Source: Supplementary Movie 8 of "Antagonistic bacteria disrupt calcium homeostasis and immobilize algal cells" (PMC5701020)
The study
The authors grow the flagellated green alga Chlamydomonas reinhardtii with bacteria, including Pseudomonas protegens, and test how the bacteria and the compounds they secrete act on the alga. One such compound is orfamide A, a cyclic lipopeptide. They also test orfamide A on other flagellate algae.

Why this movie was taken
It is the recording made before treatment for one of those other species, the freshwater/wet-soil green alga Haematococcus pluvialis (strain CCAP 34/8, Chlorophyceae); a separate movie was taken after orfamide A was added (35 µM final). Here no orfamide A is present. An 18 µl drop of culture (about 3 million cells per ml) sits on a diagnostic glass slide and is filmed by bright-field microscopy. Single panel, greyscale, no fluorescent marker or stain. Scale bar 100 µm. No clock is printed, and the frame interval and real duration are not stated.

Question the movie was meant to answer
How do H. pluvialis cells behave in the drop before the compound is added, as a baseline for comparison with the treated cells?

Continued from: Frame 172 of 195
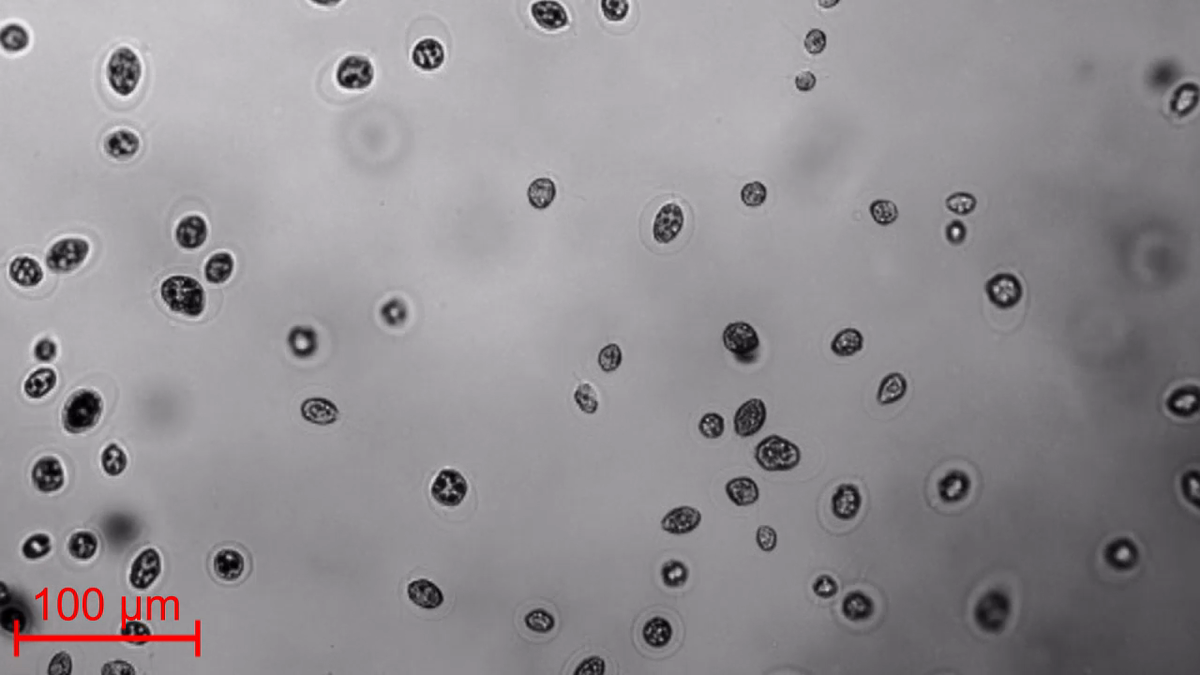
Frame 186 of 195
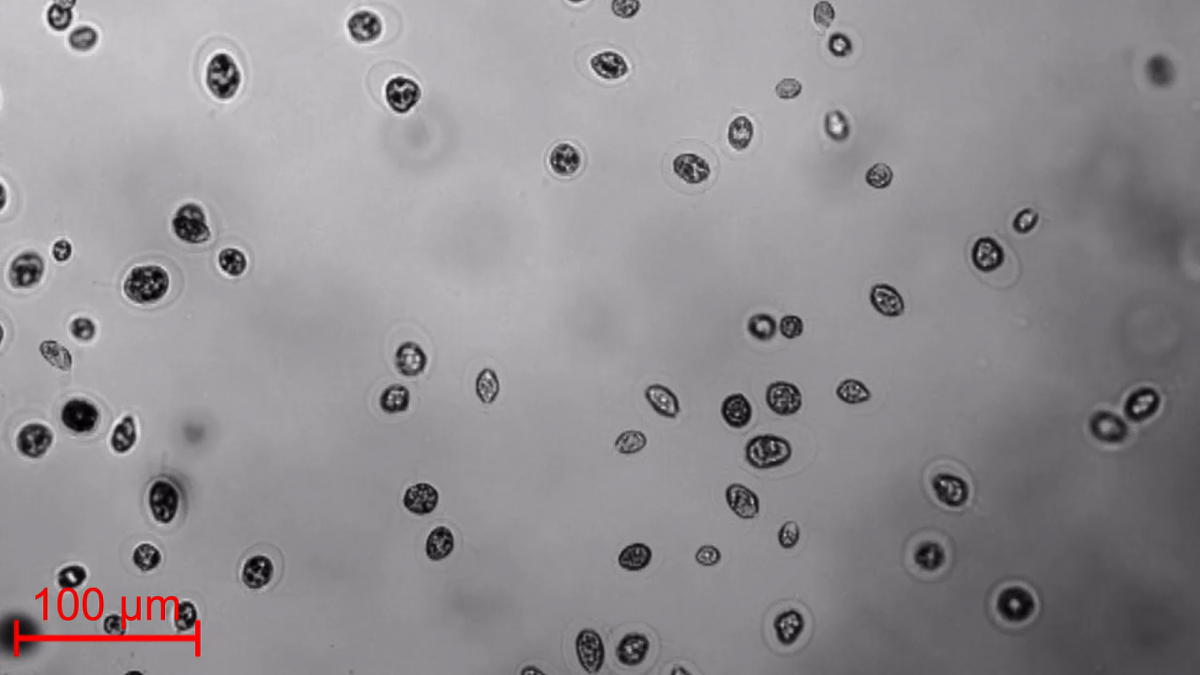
The zoospores keep swimming, and one spindle beside the very dark cell gives a clear view of anterior-flagellar swimming. It travels about 38 µm with its narrow end leading and a fine thread pointing ahead, then nearly stops. The stall suggests weaker or altered flagellar pulling, though the beat is unresolved. An out-of-focus body shifts similarly and passes behind or in front of it, so flow may add some distance.

The large granular cell moves about 21 µm, turning and speeding up late, with a faint thread ahead and its matrix trailing. The small cell whose contact with it was undecided emerges and moves away by about 40 µm, so it was not lastingly attached. The very dark cell loses its steady course: it ends within about 3 µm of its start and looks rounder, probably tilted end-on, so its propulsion is at best intermittent.

A blurred cell in the right-hand group parts from the one it overlapped, while two ringed cells at the far right converge, with attachment undecided. No cell visibly bursts or encysts.

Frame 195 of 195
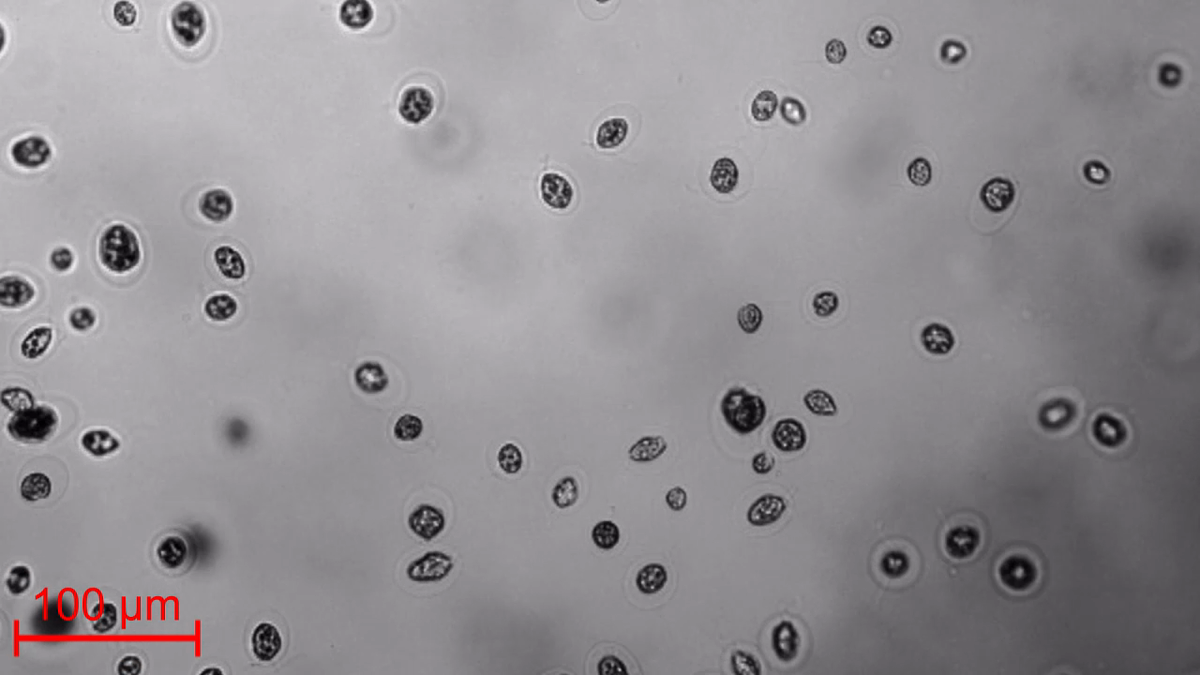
The zoospores are still swimming at the end of the recording, and the very dark cell resumes its run, so its earlier stall was a pause. It lengthens, probably tilting side-on, and travels about 26 µm along its long axis with its clear matrix trailing, then slows as another cell comes to overlap it. An out-of-focus body nearby moves about 23 µm the opposite way, again supporting propulsion. Some drift at the cell's own depth may help, because the neighbouring spindle shifts about 13 µm while its narrow end swings to the rear.

The large granular cell also travels about 24 µm. The converging far-right pair meets, then parts to about 30 µm, and a close pair in the right-hand group parts to about 41 µm. New overlaps there and near the upper edge remain undecided.

The untreated baseline is therefore a motile, mostly freely dispersed population with individual speeds, turns and pauses. No cell visibly bursts or encysts. Without a known frame interval, absolute speeds cannot be given.

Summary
*Haematococcus* zoospores convert metabolic energy into swimming, normally through dynein-driven bending of two anterior flagella. The frame interval is unknown and not quite even (frame 68 repeats 67, and every third step is shorter), so times here are frame numbers. By frame 26 neighbours moved independently, too differently for one shared current. A current was present, however: suspended specks near focus drifted one way at about 20–30 µm per 20 frames over much of the field, hardly moved near the very dark cell between frames 111 and 141, and turned slowly back near frames 170–184. Strongly defocused bodies at another depth glided steadily the opposite way. Swimming therefore shows as departure from the specks. Threads at leading tips (frames 36, 51, 95, 186) fit flagella that pull, though no beat was resolved. Cells ran straight (64), curved (146), turned nearly in place (172) and paused (186). One slender cell swam about 200 µm against the current between frames 51 and 81, and one spindle probably swam backward with two threads trailing (115). Round cells became spindles within a few frames, best explained by tilting. The large granular cell proved motile. The very dark cell was ambiguous at first, but between frames 111 and 141 it advanced about 40 µm while a nearby speck ended almost in place; it then paused, steered, ran, paused again and resumed by 195. Most followed contacts separated, although a few stayed undecided. No followed cell visibly burst, encysted or divided.

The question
Before orfamide A, most cells that could be followed were swimming as intact, mostly separate individuals, turning, pausing and changing depth. The movie answers this clearly in qualitative terms. Independent movement appears by frame 26; frames 51 and 64 show steering and straight runs, frame 81 opposed crossings, frames 108, 128 and 146 contacts that came apart, and frame 195 continued motility at the end. It answers only partly in quantitative terms: without a frame interval there are no absolute speeds, the current moves even passive objects and so blurs the immotile fraction, and flagella are rarely visible, so flagellar loss could not be scored reliably. The effect of orfamide A cannot be judged from this movie alone. As a comparison, in the companion recording after treatment about 60 followed cells moved a median of only about 1 µm in 100 frames, whereas here no cell in the five sampled windows, each about 20 frames long, ended within 5 µm of its start. In *Chlamydomonas*, orfamide A disturbs calcium balance and causes loss of flagella (PMC11009677).

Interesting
1. Some cells carry a lopsided clear matrix that trails during swimming (frames 115, 160, 172). The body may be anchored near the flagellar pole, or drag may deform a soft matrix. In the companion treated recording, cells that no longer swim still sit off-centre in their matrix, which favours a built-in arrangement, although the treatment could have altered the matrix. I am confident of the pattern and moderately confident of this cause. High-speed imaging of untreated cells through natural pauses would settle it.

2. Slender cells with little visible matrix swim alongside wide-ringed cells, a large granular cell and a very dark one. These could be ages or physiological states, and the dark cell may be loaded with reserves or pigment that slow it. Its granular interior shows briefly around frames 7–8, so focus or viewing angle also adds to its darkness. The variety is clear; its meaning is a guess. Colour imaging, lipid staining and tracking of synchronised cultures would test it.

3. One ringed spindle moved about 20 µm tail first with two parallel threads trailing (frames 108–115). It may have switched briefly to a reverse stroke, as *Chlamydomonas* can after a strong stimulus such as a flash of light, or local current may have carried it. The trailing threads are clear; the cause is moderately supported. High-speed imaging under steady dim light and after a flash, with specks as flow markers, would separate these.

